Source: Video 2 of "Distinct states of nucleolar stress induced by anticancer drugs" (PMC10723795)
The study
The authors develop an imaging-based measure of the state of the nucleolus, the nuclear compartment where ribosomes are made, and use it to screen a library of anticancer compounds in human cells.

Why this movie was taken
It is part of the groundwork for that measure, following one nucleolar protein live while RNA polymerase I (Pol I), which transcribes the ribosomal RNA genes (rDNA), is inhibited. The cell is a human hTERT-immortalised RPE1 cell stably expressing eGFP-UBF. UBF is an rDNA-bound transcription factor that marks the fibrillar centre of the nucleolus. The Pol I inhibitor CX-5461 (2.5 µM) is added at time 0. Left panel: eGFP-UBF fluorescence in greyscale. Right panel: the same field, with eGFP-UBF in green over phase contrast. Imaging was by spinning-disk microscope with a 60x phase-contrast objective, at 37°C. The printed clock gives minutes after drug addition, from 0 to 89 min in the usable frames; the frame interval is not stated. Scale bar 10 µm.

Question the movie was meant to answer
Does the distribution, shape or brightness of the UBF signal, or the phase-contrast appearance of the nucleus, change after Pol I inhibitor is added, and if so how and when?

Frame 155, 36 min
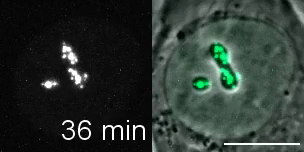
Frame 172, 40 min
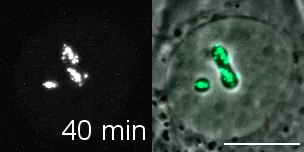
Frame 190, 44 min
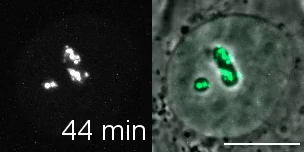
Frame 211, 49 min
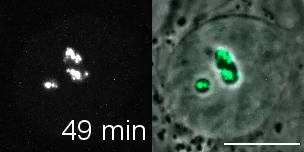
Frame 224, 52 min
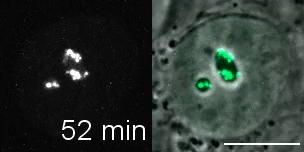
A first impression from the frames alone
RDNA gathers at the nucleolar centre before it moves out to the surface. Frames: UBF foci spread across the small nucleolus collapse into one central mass by about 36 min. This resolves into two touching beads by 44 min, which part from about 50 min and sit at the body's edges by 58 min. Known: segregation after Pol I block is usually described as rDNA retracting to peripheral caps. Inference: there may be two steps. Idle rDNA first coheres inside the granular material, and only later does its interfacial balance, or the pull of chromosomal anchors, move it to the surface. A change in the surrounding material, such as loss of pre-rRNA, could set the delay. The alternative is that the beads were always at the top or bottom surface and looked central in projection until the body turned.

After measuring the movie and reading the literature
Idle ribosomal gene clusters merge, then move outward
In one cell whose ribosomal-gene transcription was blocked, the protein marking those genes first merged into clumps overlying the middle of both shrinking nucleoli and then sat as caps at their edges, a merge-then-migrate order already published in 3D for another drug.

What cannot be tested comes first. The UBF movie has no depth, so whether clumps were inside the nucleolus or above or below it in this cell is inferred. A nucleolin movie under the same drug did not show the internal gaps that would have supported an interior stage.

When Pol I is blocked, ribosomal genes with bound UBF end up as caps on a shrunken nucleolus. The first reader saw UBF gather centrally first. In projection that is right in 2 of 2 nucleoli of this one cell. In the small one, foci merge into a dominant clump by 36-40 min. Two beads hold 0.75-0.8 um apart from 40 to 51 min, then part to 1.3 um by 61 min. UBF depth below the phase edge is steady at 3.4-3.6 px from 36 to 49 min and falls to 2.0 px at 58 min. In the large nucleolus it falls from 2.5 px at 47 min to 1.3 px at 58 min. Both falls survive three outline thresholds.

Several measurements narrow this. UBF in the small nucleolus reached both tips all along, so part of the "move" is a bridge parting as the body shortens. The left bead stops at 0.6-0.7 of the radius. The large nucleolus changes by only about 0.15 um, while its two lobes round into one and a neck already poor in UBF becomes its centre. Saturation at 34-40 min overstates the single mass.

Surface beads rolling into view remain possible for the small nucleolus. Against that as a general account, in video 6 dark gaps inside the large NPM1-marked nucleolus rise to 30% of its interior at 39-42 min and vanish by about 83 min. In a maximum projection a surface cap could not do this. Their content is unknown, and CX-5461 is reported to cause transient chromatin tunnels. The small nucleolus there shows no central gap. Flavopiridol gives strings, no caps.

The source text describes only peripheral caps, but Fig 1B prints this cell with the clump at 30-45 min and beads at 60 min. Its fixed CX-5461 images are at 5 hours, too late for this stage.

The order itself is published. Tchelidze 2017 followed UBF-GFP in 3D under actinomycin D: spots fuse, aggregates shift outward, and condensing chromatin is proposed to pull them. Others link merging and expulsion to loss of pre-rRNA. What is left is a possible pause and near-joint release under CX-5461, in one cell. No mechanism was tested.

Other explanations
1. UBF string along the long axis parts in the middle while the body shortens, its ends at the edge all along. About 35%, overlapping with the best explanation. For: UBF extent matches body extent at 26-40 min; large-nucleolus neck already poor in UBF. Against: most of the small nucleolus's bright UBF was deep at 36-49 min (0.65-0.71 of it deeper than 3 px).
2. Surface beads rolled into profile. About 20% for the small nucleolus. For: symmetric, opposite bead motion; no z; whole-nucleolus rotation is reported by others. Against: separation flat for about 11 min and then rising; large nucleolus changes in the same window; video 6 gaps.
3. Saturation merges separate foci in the display. About 10% as the whole account; likely overstates "one mass" at 34-40 min. It does not explain the later parting.
4. Repeated or blended frames. Rejected: settled frames only were used.

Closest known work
PMC5708645 (Tchelidze 2017, opened), nearest: 4D confocal of UBF-GFP in KB cells with actinomycin D. Spots gather, fuse and enlarge; a few large aggregates then shift to the periphery and fuse into 2-3 caps; condensing intranucleolar chromatin is proposed to pull them. Same: the two-step order and the anchor-pull idea. Differs: drug, cell type, hours rather than an hour. Left as new: only the CX-5461 timing in one cell.
PMC9385865 (opened): CX-5461 in HeLa, Pol I foci fewer and more peripheral, transient chromatin tunnels. Differs: no merge-then-move sequence in the passages read.
PMC10630424 (opened): theory plus fixed cells; with Pol I inhibited, fibrillar centres coalesce and are excluded to the nucleolar surface, pre-rRNA acting as surfactant; larger centres at medium CX-5461 doses.
PMC13743745 (opened): BMH-21 and 4-NQO; UBF and fibrillarin coalesce and move outward as nascent rRNA falls. Differs: expansion microscopy of treated cells, other drugs.

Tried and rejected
Nucleolin gaps in video 1: decline from 0.15 to 0.01 with no rise, so no repeat there; the same measure does find a rise and fall in video 6. NPM1 gaps in the small nucleolus of video 6: small, gone by 32-35 min, then a side notch. Gap measure on video 4 is of UBF itself and says nothing about granular gaps, so not used. Rotation from bead positions: undecidable without z. Integrated UBF brightness: unusable, saturated. Normalised depth in the large nucleolus: exaggerated by changing shape, replaced by absolute depth; its 28-30 min points lost a lobe and were dropped.

